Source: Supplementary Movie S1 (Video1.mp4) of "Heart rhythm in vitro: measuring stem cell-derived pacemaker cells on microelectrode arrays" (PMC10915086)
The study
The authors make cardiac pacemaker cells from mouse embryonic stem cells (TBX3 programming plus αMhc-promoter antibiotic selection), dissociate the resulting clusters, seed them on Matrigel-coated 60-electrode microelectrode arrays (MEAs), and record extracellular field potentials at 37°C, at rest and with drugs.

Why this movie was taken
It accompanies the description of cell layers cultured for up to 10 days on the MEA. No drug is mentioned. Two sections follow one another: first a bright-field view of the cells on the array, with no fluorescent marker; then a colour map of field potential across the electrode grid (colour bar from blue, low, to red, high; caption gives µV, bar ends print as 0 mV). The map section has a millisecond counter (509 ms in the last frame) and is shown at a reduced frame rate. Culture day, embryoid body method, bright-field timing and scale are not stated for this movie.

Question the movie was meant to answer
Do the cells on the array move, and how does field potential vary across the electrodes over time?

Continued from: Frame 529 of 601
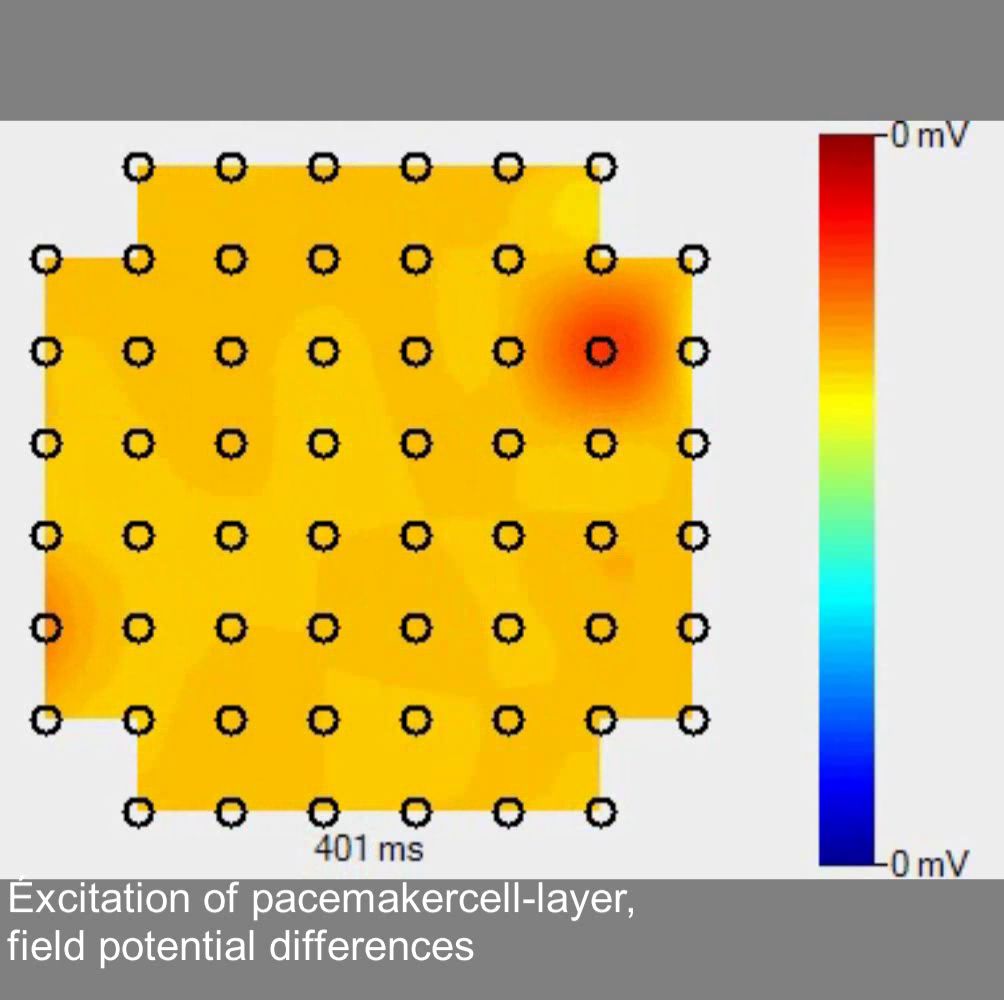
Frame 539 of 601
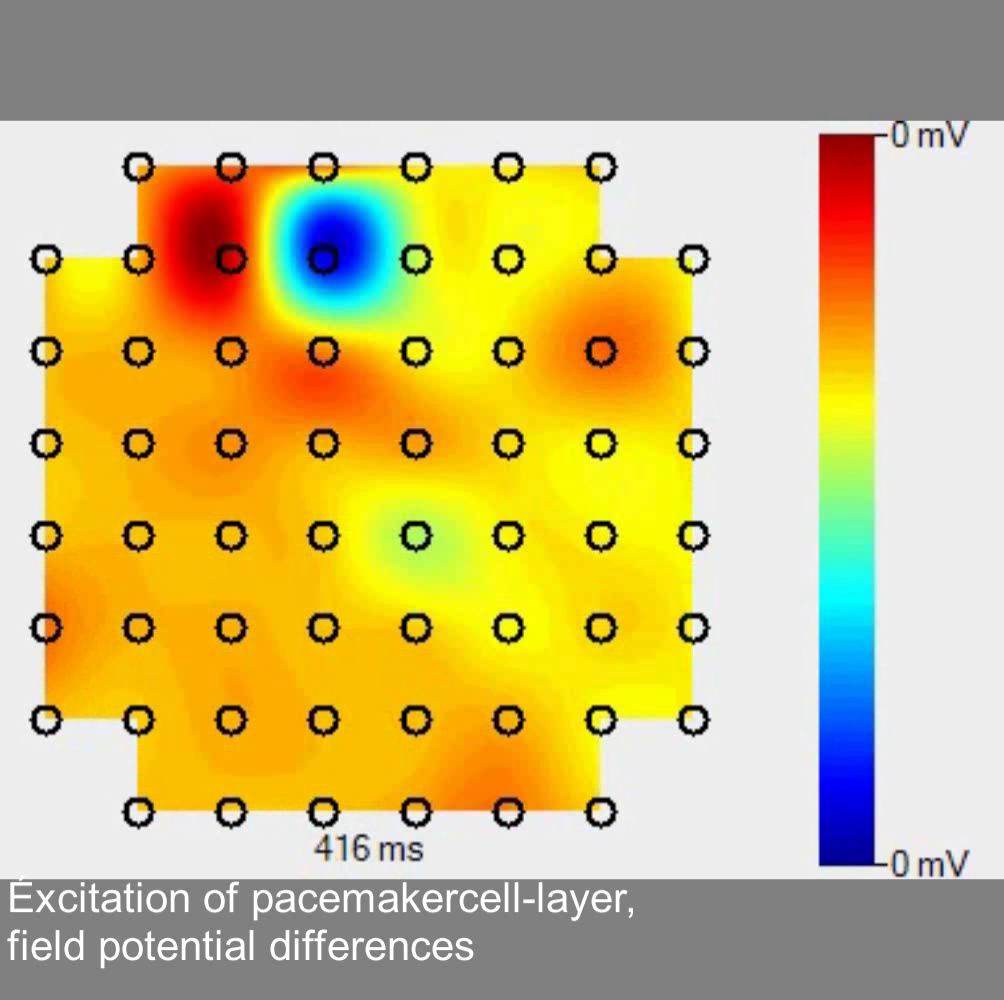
A third wave of excitation is now sweeping through the layer from the same edge as the first two, about 131 ms after the second. At 410 ms the cells are near baseline; by 413 ms a corner electrode beside the lone slow site is strongly negative, and by 416 ms the deepest negativity lies about four electrode spacings across the grid, with a weaker patch deeper in the array. Positive sites lie ahead of the negativity at both moments, as expected when cells at the front draw inward current while cells ahead, not yet fired, supply outward current through gap junctions. Interpolation may exaggerate those flanks. Cells behind the front have already lost most of their negativity, consistent with rapid inactivation of inward current.

The repeat strengthens the case for a coupled layer driven from one side, though the beat may start beyond the array. The deepest electrode differs between waves, partly because a deflection of a few milliseconds, sampled every 3 ms, is caught near its peak at different sites each time.

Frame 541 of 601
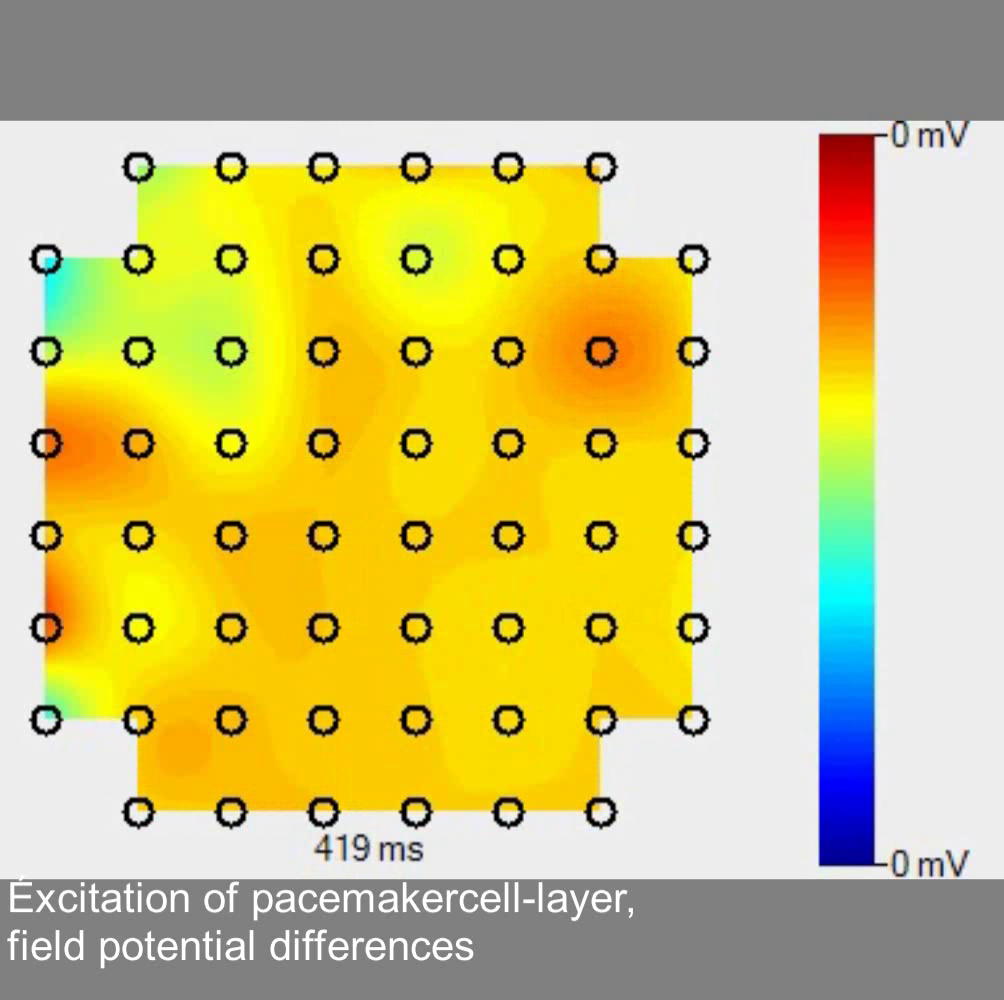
The excitation wave has crossed most of the layer and is now reaching the edge opposite its entry. The clearest sign is a reversal: cells one electrode ahead of the deepest negativity were strongly positive at 416 ms, and by 419 ms that site is mildly negative. They have probably gone from supplying current to the front to drawing inward current themselves. This makes interpolation alone a poor explanation for the positive flank. Weak negativity now reaches the far edge and a separate corner, while a newly positive edge site between them may not have fired yet.

Cells at the previous deepest site are back near baseline within 3 ms, so the fast inward current is brief, probably because it inactivates. The negativity at the far edge is shallow, either because fewer or less well-sealed cells lie there or because its peak fell between samples. The site still positive behind the front is the lone slow one, which was positive before the wave arrived, so it is not a trace left by this beat.

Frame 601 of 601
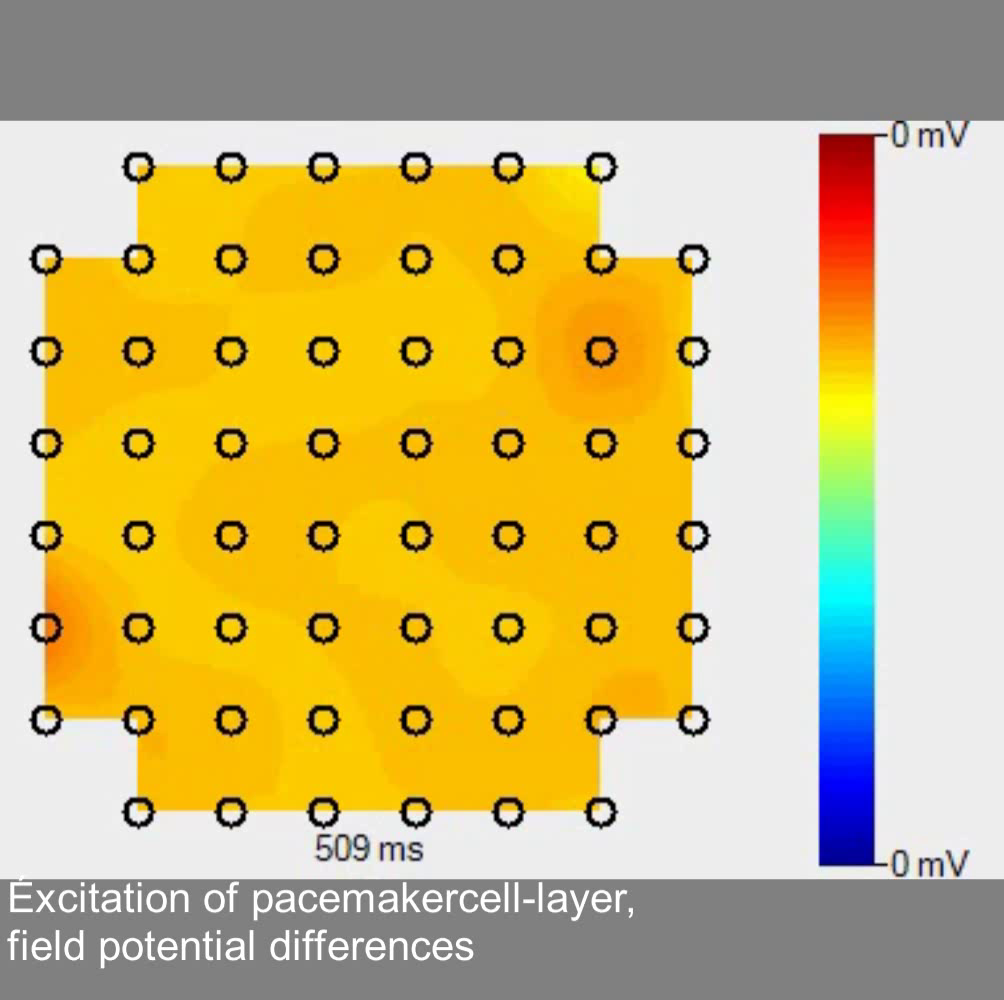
The layer has finished its third beat and gone quiet again. Negativity is almost gone by 422 ms, so the fast inward current has probably inactivated across the layer. A weak positive patch appears near the far edge around 425–434 ms and fades by about 440 ms, in the place where one followed each earlier wave, which supports return or repolarising current rather than chance noise. No new wave crosses through 509 ms.

This silence is what the rhythm predicts. Three waves entered from the same side, about 137 and 131 ms apart, equivalent to roughly 440–460 beats per minute, and only about 90 ms have passed since the last one. Cells must recover excitability within that cycle, or the next wave would be blocked. Two intervals cannot show how stable the rate is.

Two isolated sites stay positive. The one near the entry corner rises and falls irregularly, and neither spreads, so a noisy or drifting electrode remains their likelier cause. The map supports coupled, repeated, one-directional excitation; whether each of these waves triggers the motion seen in bright field is probable but was not recorded together.

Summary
Mouse stem-cell-derived cells, programmed with TBX3 and selected through the αMhc promoter, form a patchy layer that beats and conducts. In pacemaker cells generally, HCN current and calcium cycling bring the membrane to threshold, and gap junctions pass excitation to neighbours. In bright field (frames 1–299), cells across the array rock back and forth in one steady rhythm while keeping their places, by roughly a tenth to a fifth of a rounded cell's width; the dense aggregate barely moves. The map (frames 301–601) opens quiet at 900 ms before its counter restarts. Three waves then cross it from the same edge, at about 146–152, 281–287 and 413–419 ms. In each, negativity moves across the grid with positive sites ahead of it, as expected when firing cells draw current from coupled cells not yet fired. The sharp deflections last a few milliseconds, and the layer is largely quiet between waves. One site swings slowly negative alone from 167 ms, is deepest near 185 ms, recovers by about 245 ms and later drifts positive; an opposite-edge site also drifts.

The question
Yes, the cells move: they contract and relax rhythmically, about 14 cycles per 76 frames at the lowest rate that fits the sampling, without visible detachment or migration. Most moving cells share one timing. Field potential varies as repeated travelling waves, about 137 and 131 ms apart, equivalent to roughly 440–460 per minute. The shared direction and ordered spread are good evidence that much of the layer is electrically coupled. Two intervals cannot establish how stable the rhythm is, and the bar's rounded labels prevent reading amplitudes. Because the bright-field frame rate is not stated, the beating rate there cannot be compared directly with the map.

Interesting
First, the front crosses about one electrode spacing per millisecond. If spacing is 100–200 µm, as on common arrays, conduction is roughly 0.1–0.2 m/s. In rabbit sinus node, conduction is about 0.02 m/s in the centre and 0.3 m/s in the periphery [PMC3997424], so these cells may conduct more like the nodal periphery, perhaps with more sodium current or better coupling. Confidence is moderate for the speed in spacings and low for the cause. The array's stated pitch, finer time sampling and connexin and sodium-channel staining would test it.

Second, all three waves enter from the same side, which suggests a stable leading region at or beyond that edge, with moderate confidence. A wider array, or locally silencing that edge, would show whether another region takes over.

Third, the lone site's slow negative swing follows the first wave by about 20 ms but does not recur after the next two, so electrode drift is likelier than a local action potential, with moderate confidence. Cell-free recordings, raw traces and ion-channel blockers would separate them.

Fourth, the rounded cells move with the beat. They may be contracting themselves or riding on spread cells below. Simultaneous field-potential, calcium and high-speed motion recording, with sarcomere staining, would decide this and show whether every wave produces a contraction.

